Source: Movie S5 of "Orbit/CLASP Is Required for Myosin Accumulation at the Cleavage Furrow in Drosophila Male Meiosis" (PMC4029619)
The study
The authors film living Drosophila primary spermatocytes, from adult testes dissected and spread under mineral oil, to study how contractile ring components and microtubules behave during meiotic division. They deplete individual proteins by spermatocyte-specific expression of dsRNA (RNAi), or use drugs or mutants.

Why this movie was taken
It shows a primary spermatocyte in meiosis I expressing dsRNA against pebble, which encodes a RhoGEF known as an activator of Rho1. Colours are assigned by the authors: mRFP-tubulin (microtubules) is shown in green and GFP-Sqh (myosin II regulatory light chain) in red. It is a single merged view from a widefield fluorescence microscope. The methods give one image pair every 30 s; the movie file repeats frames, so file frames are not equal time steps. No clock or scale bar is visible in the frames supplied, and the movie's start and end times are not stated.

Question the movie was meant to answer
When Pebble is depleted, where is myosin II during the division, and how do its distribution, the microtubules and the cell shape change over time?

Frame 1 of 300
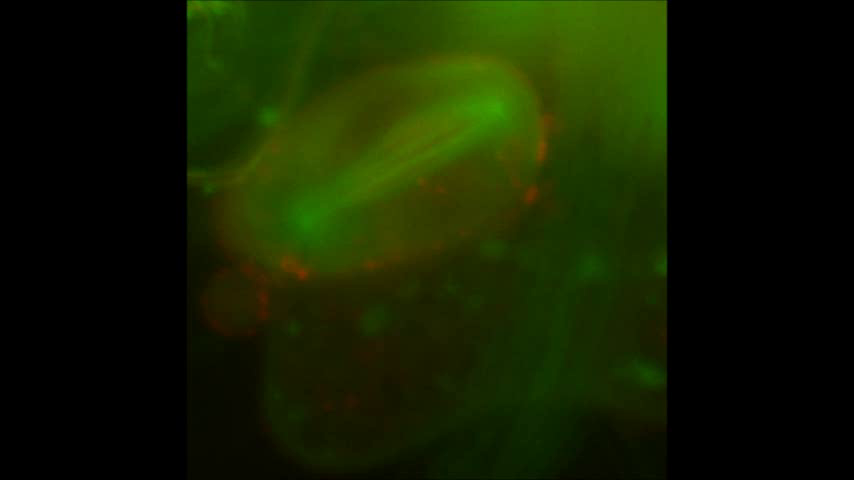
This is a Drosophila primary spermatocyte in meiosis I, a large cell that must segregate its homologues and then pinch in two. Centrosomes at the spindle poles organise asters, and microtubules between them and toward the cortex help mark the division plane. Normally the RhoGEF Pebble, brought to the equatorial cortex with the centralspindlin complex, loads Rho1 with GTP. Rho1 then drives actin assembly through the formin Diaphanous and myosin II activation through Rho kinase, which phosphorylates the light chain Sqh, so a contractile ring forms and ingresses. With Pebble depleted, the movie asks whether myosin can still reach the cortex, where it goes, and whether any furrow follows.

The spindle is already bipolar and long, with tubulin concentrated at two poles near opposite ends of an elongated cell and bundles running between them. Spermatocytes can show this pole-to-pole arrangement for minutes before any furrowing, and the chromosomes are unlabelled, so metaphase and early anaphase both remain possible. Sqh forms no equatorial band, and the cell outline shows no furrow. Its brightest cortical patches instead lie near the two ends of the cell, with weaker specks along one flank and some puncta that appear to be inside. One frame cannot tell whether equatorial myosin has failed to assemble or is simply not due yet; part of the cortex is also out of focus.

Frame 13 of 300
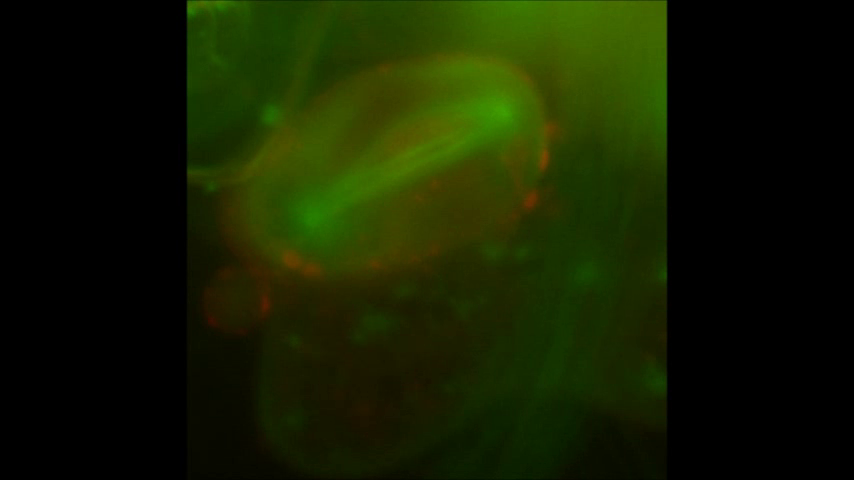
The spermatocyte holds its long bipolar spindle without starting to constrict. The two tubulin-rich poles stay almost the same distance apart, so there is no clear spindle elongation here. The bundles between them look a little more closely gathered along one side of the spindle. That could be early bundling of interpolar microtubules, but a small tilt or focus shift in this widefield view could produce the same look.

Sqh still builds no equatorial band. Its strongest patches keep to the cortex near the two ends, shifting or changing shape only slightly, while faint specks dot one flank and a small one appears on the opposite flank. The persistent patches mean that some myosin sits at or near the cortex despite Pebble depletion; what is missing so far is its concentration at the equator. That would fit weak local Rho1 activation, but with repeated file frames this interval probably covers only one or two real time points, too few to call it failure.

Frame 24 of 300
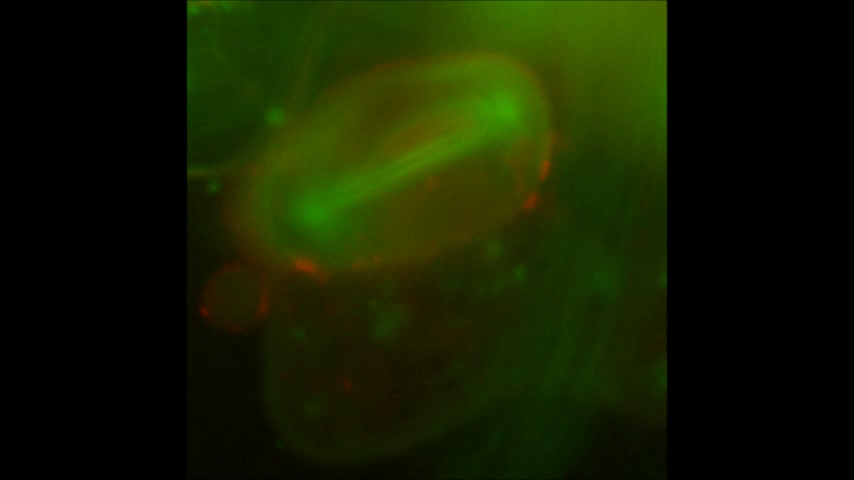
The spermatocyte is gathering its pole-to-pole microtubules into a tighter bundle without an equatorial myosin response so far. The tubulin bundles between the poles now look denser and more continuous midway along the spindle, which supports the earlier guess of bundling, although the plane of focus has shifted slightly. The poles remain about as far apart as before, so the tightening comes without measurable spindle elongation. Without elongation or a chromosome marker this could be late spindle assembly before anaphase as easily as a central spindle forming, so the missing equatorial myosin cannot yet be blamed on low Pebble.

Sqh remains in cortical patches near the cell ends. At one end, two neighbouring patches have become one brighter, elongated patch, probably by merging or local flow, though refocusing could contribute. Specks along the nearby flank have become fainter rather than collecting into a band, and both flanks remain unfurrowed. The change spans only one real time point, so an early stage is the simpler reading.

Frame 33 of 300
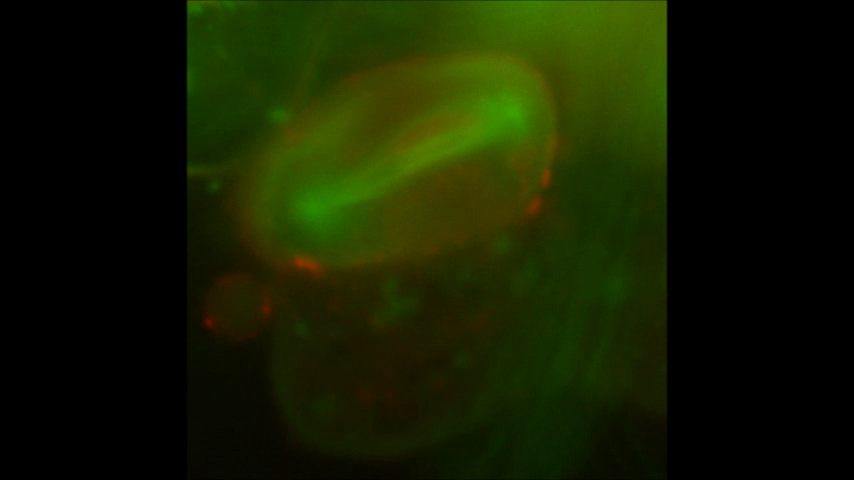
The spermatocyte keeps its interpolar bundle, but the cell cortex still does not respond with an equatorial ring. The tubulin-rich poles are at most slightly farther apart, a difference too small to count as anaphase elongation. The bundle between them is still continuous but looks broader and less sharp, so it has not tightened further; a small focus change probably explains the blur.

Sqh stays in the same few cortical patches near the cell ends. The elongated patch persists and follows the curve of the cortex, while flank specks remain faint and scattered and neither side indents. Such stability suggests anchored myosin rather than material flowing toward the equator. My earlier suggestion of weak local Rho1 activation is therefore not the only reading: the paired short patches at one end could be an older intercellular bridge seen edge-on, or a contact with a neighbouring cell. Neither would report a response to this spindle.

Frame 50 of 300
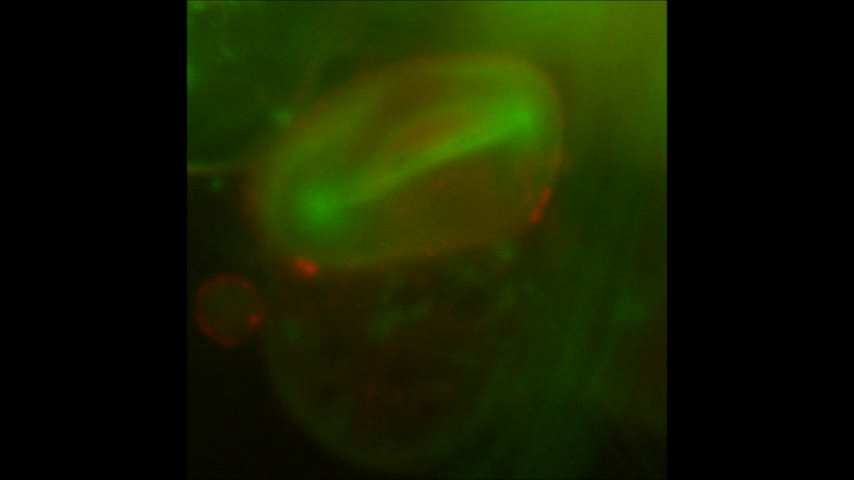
The spermatocyte keeps its microtubule scaffold without building a contractile ring over it. The pole-to-pole bundle has become narrower and straighter, especially as it approaches each pole, while the poles stay the same distance apart. A bundle that persists at constant length fits a spindle that has not begun to elongate, though a slight focus shift may account for some of the sharpening. Sqh still makes no equatorial band, and neither flank indents.

The cortical myosin changes shape but stays near the cell ends. The two short patches at one end now join into a continuous line along the cortex, and the elongated patch at the other end has become more compact. A ring canal left from an earlier incomplete division could look like two spots in cross-section and a line when focus reaches its upper or lower rim. This makes the older-bridge reading more likely, and weakens my earlier suggestion that patches merged by local flow, but real cortical remodelling remains possible.

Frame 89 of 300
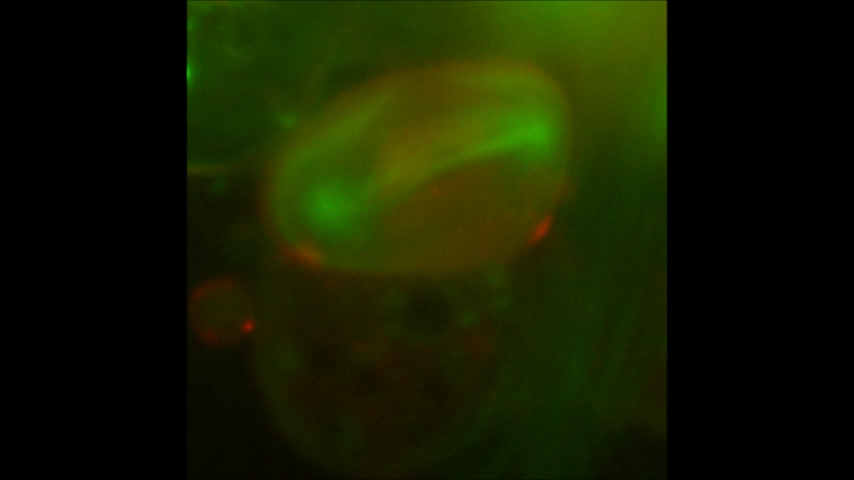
The spermatocyte's microtubule array is rearranging without elongating, and the cortex still makes no ring. The straight bundle gradually bows, then broadens and fades at mid-spindle and toward one pole, while staying sharp near the other. The poles remain equally far apart, so the bowing could come from microtubules bending around the smooth, microtubule-poor region beside them, though focus drift may cause some of the fading. At the stated 30 s per image, pole separation has now held within about 2% for four and a half minutes, so the cell is probably still before the elongation of anaphase B.

Along the opposite flank, peripheral microtubules from one aster stand out more clearly, reaching toward the equator. In normal spermatocytes such microtubules contact the cortex during anaphase and help specify the furrow (PMC8870657), yet here Sqh does not gather near them and neither flank indents. One end patch spreads along the cortex and the other shortens and brightens, but neither moves equatorward. Pebble depletion would explain this, but an early stage explains it more simply.

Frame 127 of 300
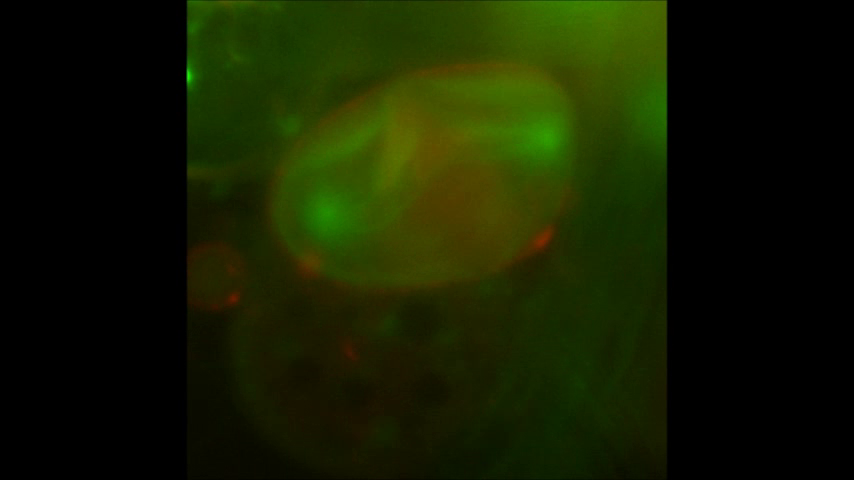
The spermatocyte is breaking up its pole-to-pole bundle and redirecting microtubules toward one flank, a rearrangement that probably marks anaphase. The bowed bundle first loses its mid-span. Fibres from one pole then swing toward that flank, while the peripheral bundle from the other aster sharpens and points at the same equatorial region. Between them, a diffuse, lens-shaped tubulin patch turns crosswise to the spindle. The poles, steady until now, move about 7% apart over these two minutes, with the largest change at the end, so spindle elongation is probably beginning.

In normal spermatocytes, microtubules meeting near the equatorial cortex help deliver Pebble's partners and localise Rho1 activation. Here Sqh appears only as a thin, fairly even line along that flank, partly perhaps from refocusing, with no equatorial band or indentation. The end patches persist where they were. Microtubules reaching the flank without a local myosin response would fit a block at Rho1 activation, though ring assembly could still be late. The opposite flank lacks comparable bundles in this focal plane.

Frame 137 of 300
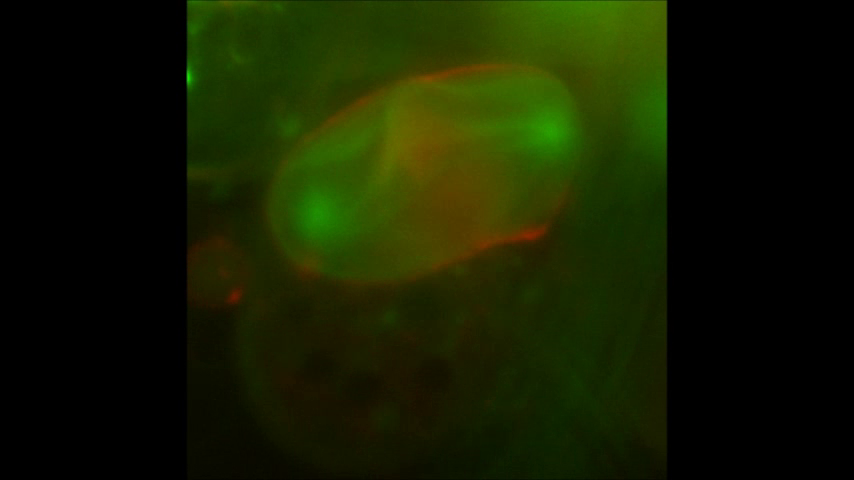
The spermatocyte is now recruiting myosin to its cortex during what looks like anaphase, so Pebble depletion has not abolished the response here. Within a single imaging step, about 30 s, Sqh brightens along both flanks. On the flank where the microtubule bundles converge, it forms a broad arc spanning the equator. On the other, the end patch draws out into a line reaching the equator, and the cortex there flattens and bends slightly inward, which suggests contractility. The poles also move another 6% apart, supporting anaphase.

My suggested block at Rho1 activation now looks too strong: the earlier absence of myosin was at least partly stage. Residual Pebble after RNAi or another activator could supply this myosin, though refocusing may add some brightness. The recruitment is broad and uneven, and strongest off the equator on the flattening flank, where few bundles are visible. Whether it can tighten into a ring remains open.

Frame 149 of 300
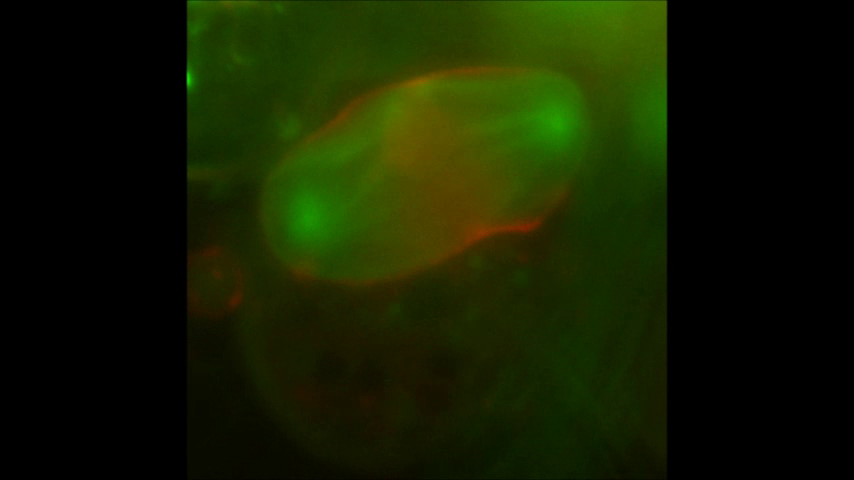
The spermatocyte is now deforming under cortical contraction, but the contraction is uneven rather than a single equatorial ring. On the flank that had flattened, the Sqh line brightens toward the equator and the cortex bends inward more clearly. On the opposite flank, Sqh gathers nearer the other pole and a shallow dip appears there. The two dips are offset diagonally, so residual Pebble or another activator may drive contractility without confining it to one plane.

The poles move farther apart and the cell lengthens, consistent with anaphase B. The crosswise tubulin patch fades, while a small tubulin focus forms at the cortex where peripheral bundles meet near the equator. Sqh overlaps it, yet the cortex does not dip there, suggesting microtubule contact alone is not enough for local furrowing.

Because the former end patch now lies along a bending cortex, my older-bridge reading cannot explain all of its myosin, though a neighbouring cell could shape this contact.

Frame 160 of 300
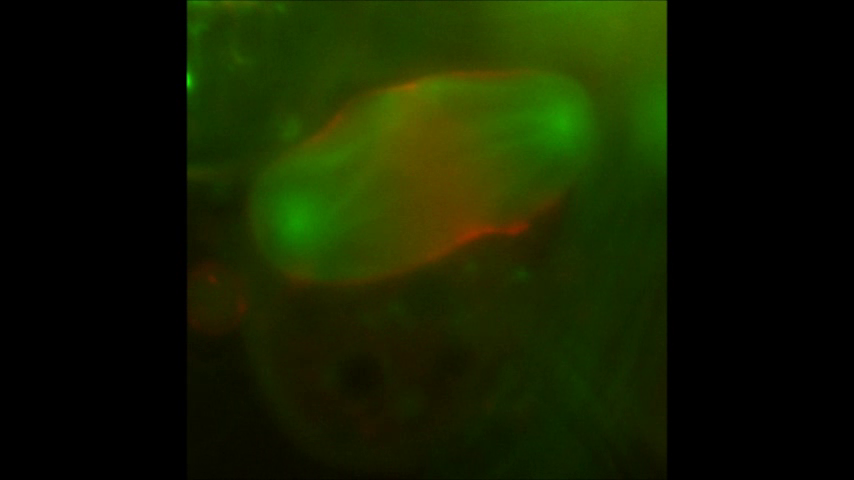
The spermatocyte keeps elongating while its off-centre contractions deepen a little, so myosin is deforming the cortex but has not closed into one ring. The poles separate by another 6% or so and the cell end beyond one pole is pushed outward, as expected of continuing anaphase B. On the flank with the strongest Sqh, the bright segment and its hollow shift toward the equator. Cortical flow could carry myosin that way, although contraction or stretching of the cortex beneath it would look similar.

The opposite flank's indentation sharpens around a Sqh-rich segment, still nearer the other pole. Between that dip and the equator, the cortical tubulin focus with its Sqh becomes more compact but still does not sit in a dip. This focus now lies almost directly across the cell from the brightest Sqh on the other flank, so myosin is beginning to mark a common plane near the equator even though the indentations do not match. Myosin position and cortical bending are therefore partly uncoupled, as could happen if contractility is weak and spread out when Pebble is low. The change spans one real time point.

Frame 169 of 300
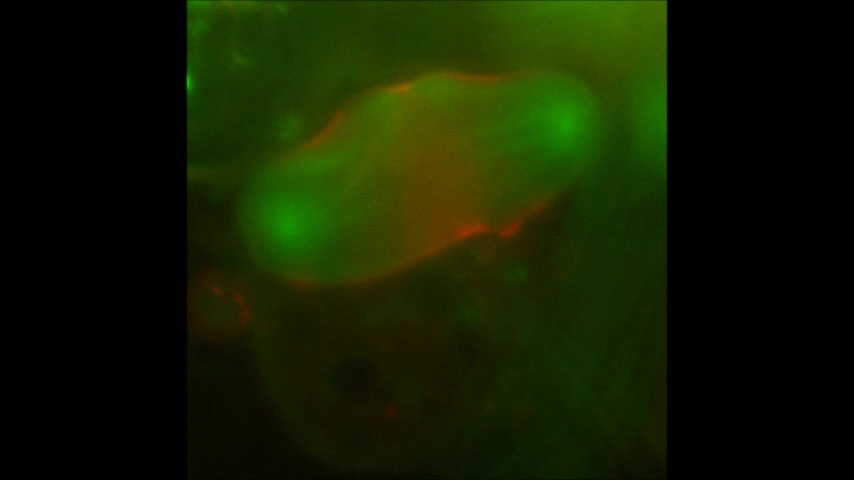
The spermatocyte keeps contracting its cortex at several separate places rather than around one equatorial plane. On the flank with the cortical tubulin focus, the Sqh-lined dip near one pole deepens and a second shallow dip appears near the other pole, also lined by Sqh. The cortex between this new dip and the focus bulges outward, probably because contraction on both sides pushes cytoplasm into a weaker stretch, like a small bleb.

The strongest Sqh line, on the opposite flank, kinks and separates into two bright segments, as if the cortex were buckling or its myosin clustering. Its hollow deepens near the equator, roughly facing the tubulin and Sqh focus, which itself is still not drawn in. The equator is thus contracting from one side only, while the dips nearer the poles show that contractility is not confined there. The poles separate by about another 5%, so anaphase B continues while ingression remains shallow.

A diffuse Sqh haze crosses mid-cell, but it is no brighter than before myosin reached the cortex. It may be mostly cytoplasmic Sqh in the region between the asters, so it is not yet evidence of an equatorial band above or below focus.

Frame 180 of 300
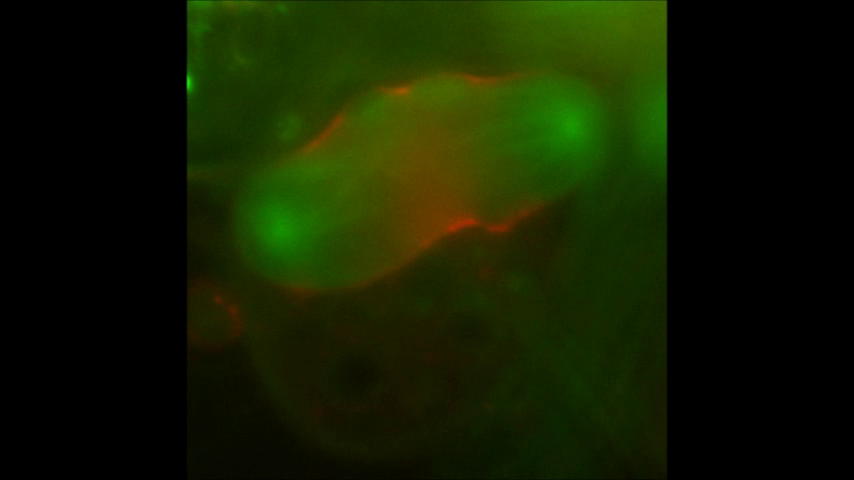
The spermatocyte is bringing some of its scattered contraction toward the equator, though it still has no single closed ring. On the flank with the strongest Sqh, the hollow deepens and its two bright segments shift further toward mid-cell. The Sqh haze beside it strengthens and runs roughly crosswise, which makes a loose equatorial band above or below focus more likely. That would fit cortical flow plus weak Rho1 activation by residual Pebble, or by another activator.

On the opposite flank, Sqh at the cortical focus spreads into a short line that now sits in a small notch, so my earlier point that this site was not furrowing no longer holds. The two off-centre dips beside it persist, and the cortex between the three bulges like small blebs, leaving that flank scalloped rather than cleanly furrowed.

The poles part slightly more and one end swells, probably from continuing anaphase B and displaced cytoplasm.

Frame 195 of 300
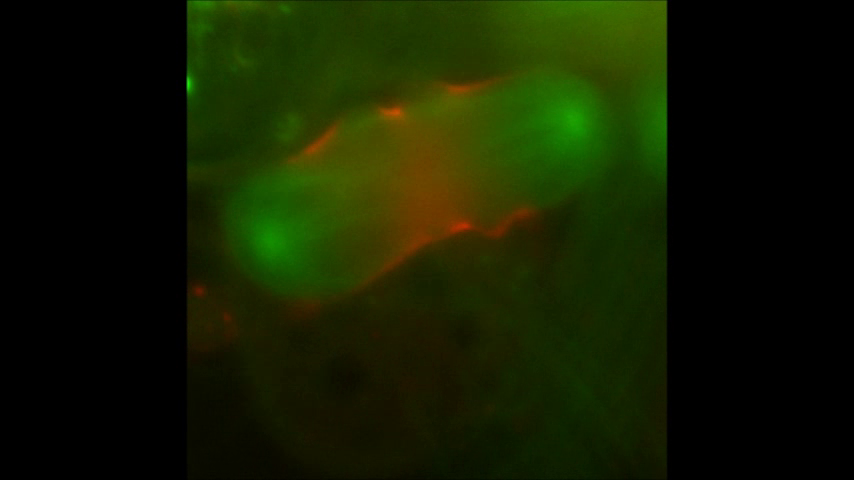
The spermatocyte is now narrowing at its middle as the scalloped flank begins to furrow opposite the hollow already present on the other side. On the scalloped flank, the equatorial Sqh focus brightens and compacts as it moves inward, slowly at first and then more clearly. The cortex bulging beside it, toward the nearer of the two poles, flattens as it is drawn in. Across the cell, Sqh persists in the opposite hollow, and the haze between them strengthens at mid-cell while thinning toward the poles, running more evenly from flank to flank. That makes a loose, broad equatorial band more likely than cytoplasmic myosin alone, and the contraction is no longer one-sided.

The contraction remains poorly confined, however. A Sqh-rich segment near one pole also brightens, and the kinked cortex on the opposite flank stays folded, as would fit weak, spread-out Rho1 activation. The poles move farther apart, reaching about half again their starting separation, so anaphase B continues, but no dense tubulin midzone accompanies the narrowing in this focal plane.

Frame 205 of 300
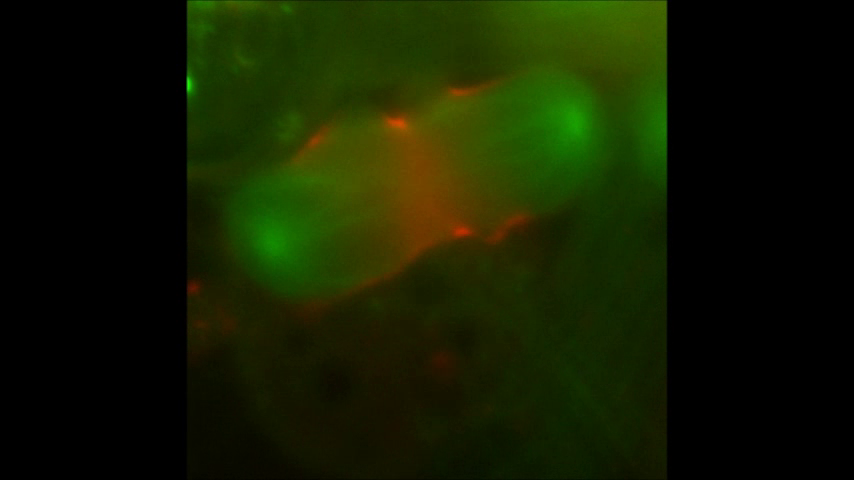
The spermatocyte is condensing its loose equatorial myosin into a narrower band, the most ring-like arrangement so far. The diffuse Sqh between the flanks draws together into a clearer stripe, nearly perpendicular to the spindle, linking the focus on the scalloped flank with the one in the opposite hollow. Both foci become more compact. This supports the loose equatorial band inferred earlier, and probably reflects residual Rho1 activity letting actomyosin coalesce, although a slight refocus could sharpen the stripe.

Ingression remains lopsided. The scalloped flank's focus moves inward within one 30 s step, deepening its notch and shortening the span across the equator by about 5%, while the opposite focus does not advance and the cortex beside it rounds outward, perhaps filled by displaced cytoplasm. The Sqh segment nearer one pole shortens and weakens, but other off-centre patches and the kink persist, so contractility is better focused yet not confined. The poles do not separate further, so this narrowing is not simply stretching by anaphase B.

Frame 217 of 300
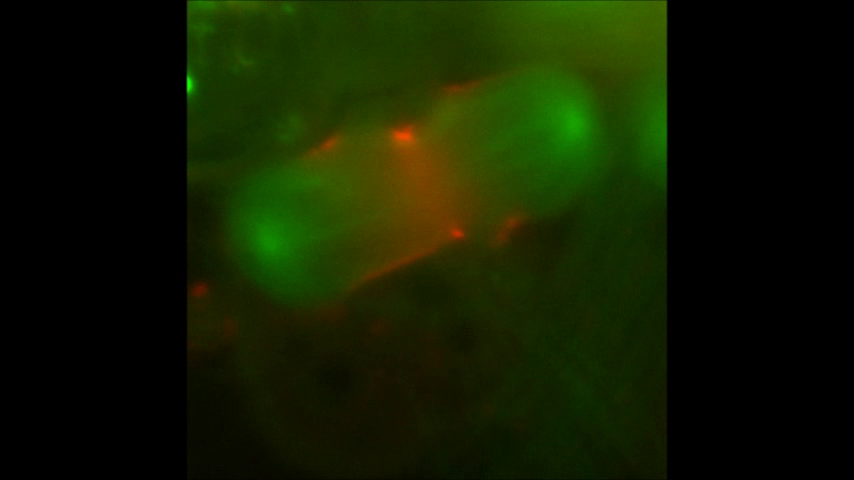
The spermatocyte is tightening its equatorial myosin into a smaller ring-like band, so low Pebble has not prevented constriction in this cell, although assembly has been disordered. Within one 30 s step, the Sqh focus on the scalloped flank brightens and moves inward again, and the focus across from it shrinks to a compact spot. The span between them falls by about 12%, while the stripe joining them becomes straighter. The poles barely separate further, which favours active contraction over stretching.

The closure remains one-sided, because the opposite focus hardly advances. Beside it, toward one pole, the hollowed cortex straightens into a taut, Sqh-lined edge, probably under tension from the ring. On its other side, the kinked Sqh segment fades and separates from the focus, and one off-centre patch on the scalloped flank also weakens. Contractility is therefore becoming better confined, probably as remaining Rho1 activity concentrates at the equator, though refocusing could contribute to the fading. Whether assembly is also delayed cannot be judged without a matched normal cell.

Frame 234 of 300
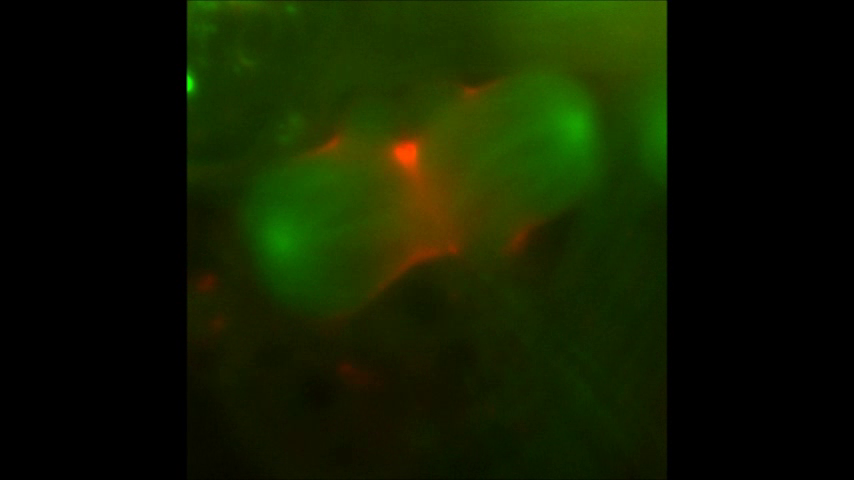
The spermatocyte keeps pulling its ring-like band inward from one side, but mostly shifts the band across the cell rather than closing it. In two steps, the Sqh focus on the scalloped flank grows into a bright wedge and moves deeper. The opposite focus dims and shifts outward almost as far, so the span between them shrinks only slightly. Myosin is probably compacting strongly on one side while the other side of the ring resists poorly, as would fit uneven Rho1 activation.

Beside the weaker focus, the Sqh-lined cortex I described as taut now bends into a hollow facing one daughter half, so contraction there is off the ring plane. The off-centre patches also persist, with faint bulges between them and the wedge, so my view that contractility was becoming better confined was too optimistic.

The poles come slightly closer, so anaphase B has at least paused; lateral pulling or a small tilt could explain the shortening.

